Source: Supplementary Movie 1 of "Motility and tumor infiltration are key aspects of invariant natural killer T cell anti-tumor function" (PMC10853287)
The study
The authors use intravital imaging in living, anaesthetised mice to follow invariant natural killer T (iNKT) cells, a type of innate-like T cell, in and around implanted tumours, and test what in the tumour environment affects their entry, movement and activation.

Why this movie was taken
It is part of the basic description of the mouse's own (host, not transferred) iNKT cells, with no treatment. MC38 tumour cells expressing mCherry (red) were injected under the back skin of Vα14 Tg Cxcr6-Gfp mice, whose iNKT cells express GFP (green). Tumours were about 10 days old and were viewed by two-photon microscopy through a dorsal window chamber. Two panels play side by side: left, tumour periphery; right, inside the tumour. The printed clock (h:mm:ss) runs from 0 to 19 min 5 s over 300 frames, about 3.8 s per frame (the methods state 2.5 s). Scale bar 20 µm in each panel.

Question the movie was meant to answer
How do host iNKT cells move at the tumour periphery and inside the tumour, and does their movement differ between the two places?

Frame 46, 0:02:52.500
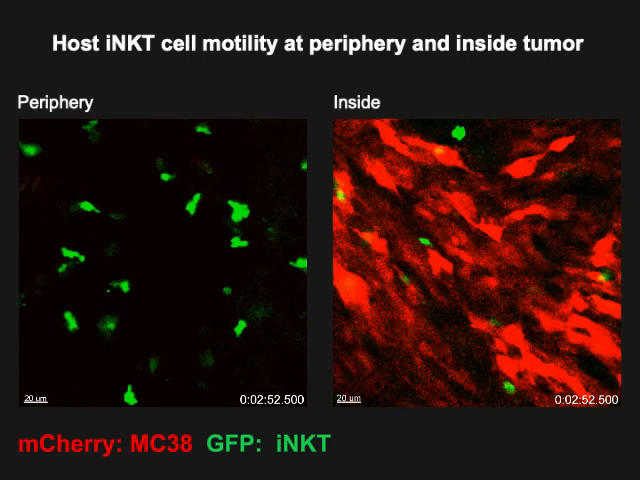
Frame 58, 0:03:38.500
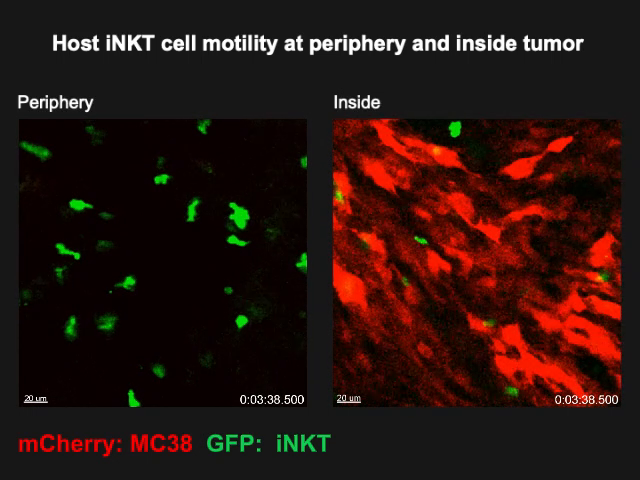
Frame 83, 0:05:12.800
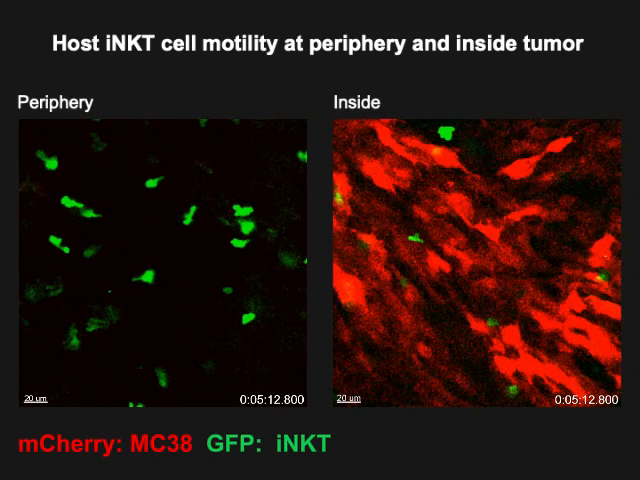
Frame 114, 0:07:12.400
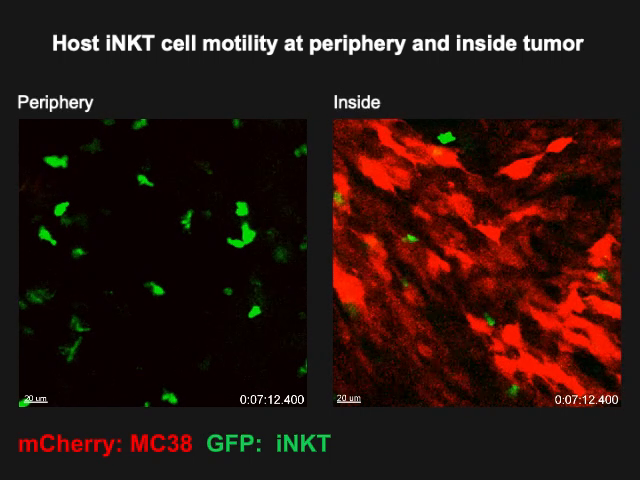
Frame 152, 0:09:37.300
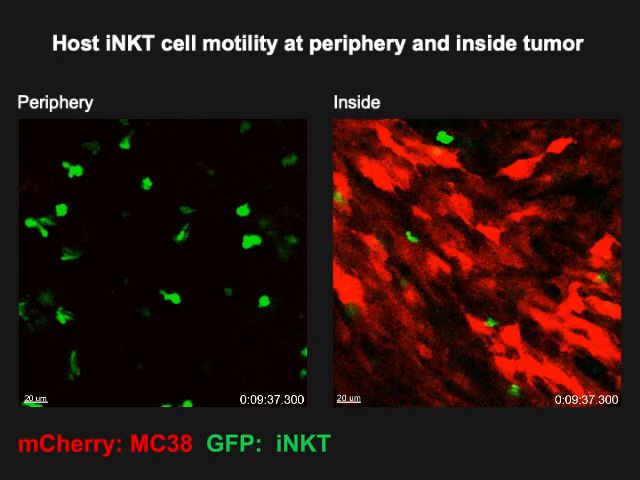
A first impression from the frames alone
Tiny stationary GFP spot left behind a crawling iNKT cell (possible shed tail fragment or migrasome-like particle). Frames: as the central cell moves on and its thin tail retracts (about 2:40-3:38), a GFP-positive speck much smaller than a cell is visible just behind it. It stays at the same place relative to the field through about 7:35. A speck at the same position can still be made out near 10:50 and 14:41, while the cell ends tens of µm away. I cannot see it before the cell passes, although the cell body lay close enough to hide it. Established: leukocytes can shed membrane or cytoplasm from the rear when adhesions release late, and some such particles carry guidance or signalling cues. Inference: the strained tail broke and left GFP-containing cytoplasm on the matrix. The notes describe tail retraction but not this residue. A fixed autofluorescent grain is the main alternative.

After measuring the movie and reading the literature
Immune cell leaves a glowing speck behind
Beside a mouse tumour, one crawling immune cell moved off and a bright speck about 2 micrometres across stayed where a faint side bulge of the cell had been, perhaps a shed scrap of that cell, though a change of focus cannot be excluded.

What counts against shedding comes first. A search for dots that emerge beside a cell and end far from it finds this one among 37 track segments in the main periphery panel and none among 126 segments in seven other panels. The same search on time-reversed movies also finds one. So the case rests on the sequence of images of one event, not on numbers. A z series, a spectrum or a membrane label would decide it, and none can be had from this movie.

The dot itself is real. It is separate from frame 28 (1:43), about 2 µm across, detected in 110 frames up to 143 and again at 161-173. Its later place is nearly black in frames 1-20, so an always-visible grain fails. It drifts about 3 µm, and it fades much more than a fixed bright body nearby.

The frames before separation contradict the tail reading. The cell puts out a faint bulge from the underside of its front in frames 13-23, the body slides past, the bulge narrows to a stalk by 24-27, and a dot remains at 28, 3.5 µm from the cell edge. The tail tip is then 13 µm away and passes nearest only at frame 50, which explains the impression from still frames.

I give about 50% to a piece of side protrusion left behind. The main worry is focus. The dot grew about 2.6-fold brighter after separating. The dim cell below rose 25% over the same interval, and a sharp speck at the panel edge appeared and peaked at frames 43-50. A small shift in depth at that time is likely. It would explain the brightening of a shed piece, but could equally reveal debris already there. In movie 3, two specks appear long after cells left.

A second speck, at (208,122-125), is uncovered as another cell withdraws its rear; the place was covered from frame 1, so it is weak support. Copies pasted into every panel tested were nearly always recovered at full brightness but often missed at half, so absence elsewhere covers only bright dots.

A dim cell crosses the dot at frames 105-150 and the dot shifts with it and dims; pick-up is untested.

The paper tracks whole cells; its text, Fig. 1 and supplements say nothing of residues. Shed neutrophil trails are the nearest work opened, with T cell integrin clusters, microvillus particles and migrasomes also known. At most this is one new example, in a new cell type and setting, of a known kind.

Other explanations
1. Pre-existing debris or grain brought into focus or pushed as the cell passed: about 25%. For: simultaneous edge speck, brightening after separation, cell-free specks in movie 3, faint specks ahead of the flank in frames 3-12. Against: a stalk joined it to the cell in frames 24-27; dark at its later place.

2. In-plane tip of an out-of-plane process of this or another cell: about 20%. For: brightness and position change; a dim cell with a thread of specks crosses at frames 105-150. Against: it stays while both cells move away.

3. Fixed autofluorescent grain always in plane, the reader's main alternative: about 4%. It was dark before, moves about 3 µm, and fades more than the fixed body. Red at the dot (60) resembles red in GFP cells (52), so colour does not separate them.

4. Pixel or compression artefact: about 1%. Several pixels wide, mobile, over 100 frames.

Tail breakage, the reader's version, is disfavoured as the site: the tail was 13 µm away at separation.

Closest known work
Nearest opened: PMC7806483, neutrophils on fibronectin whose elongated uropods detach as integrin-dependent trails; it cites trails that guide CD8 T cells. Same: micrometre-scale remnant left by a crawling leukocyte. Differs: neutrophils, in vitro imaging, rear origin.
PMC2994845 (opened): T cells on ICAM-1 shed LFA-1 clusters behind them when calpain is inhibited. Same: T cell, remnants. Differs: inhibitor, in vitro, trailing edge.
PMC6682677 (opened): review; T cell microvilli break off on antigen-presenting cells. Same: protrusion-derived. Differs: needs TCR and adhesion signals; final size 40-100 nm.
PMC11473597 (opened): migrasome review, including immune cells and intravital neutrophil migrasomes in mouse liver. Differs: retraction fibres, markers, not iNKT.
PMC11081009 (not opened; opening): retraction fibres also come from retracted lamellipodia or filopodia, so a side origin is already allowed.
Left as new, if real: one iNKT cell, in living tumour-edge tissue, with a side origin. No such case turned up in checks.

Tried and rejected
Counting forward against time-reversed events: 1 against 1, no excess. On viewing, the reversed event is the edge speck, which appeared as a bright cell withdrew at the border and later faded beneath a dim cell; it is not clean evidence for either side. Fixed pixel and always-present grain (dark before, moves, fades). Bleaching: the fixed body dropped much less. Tail origin: geometry. Mass balance: parent intensity was already falling (24325 at frame 14 to 20078 at frame 29), far more than the spot holds, so uninformative. Specks lying on cell-swept ground: 41% of the field is swept, 71% with a 6 px margin, so no power. Specks at (12,194), present from the start, and (134,11), in ground covered by dim cells, say nothing. The first tracker caught cell light in frames 1-27 and 265-300; not used. PMC6677682 was opened by mistake and is unrelated.

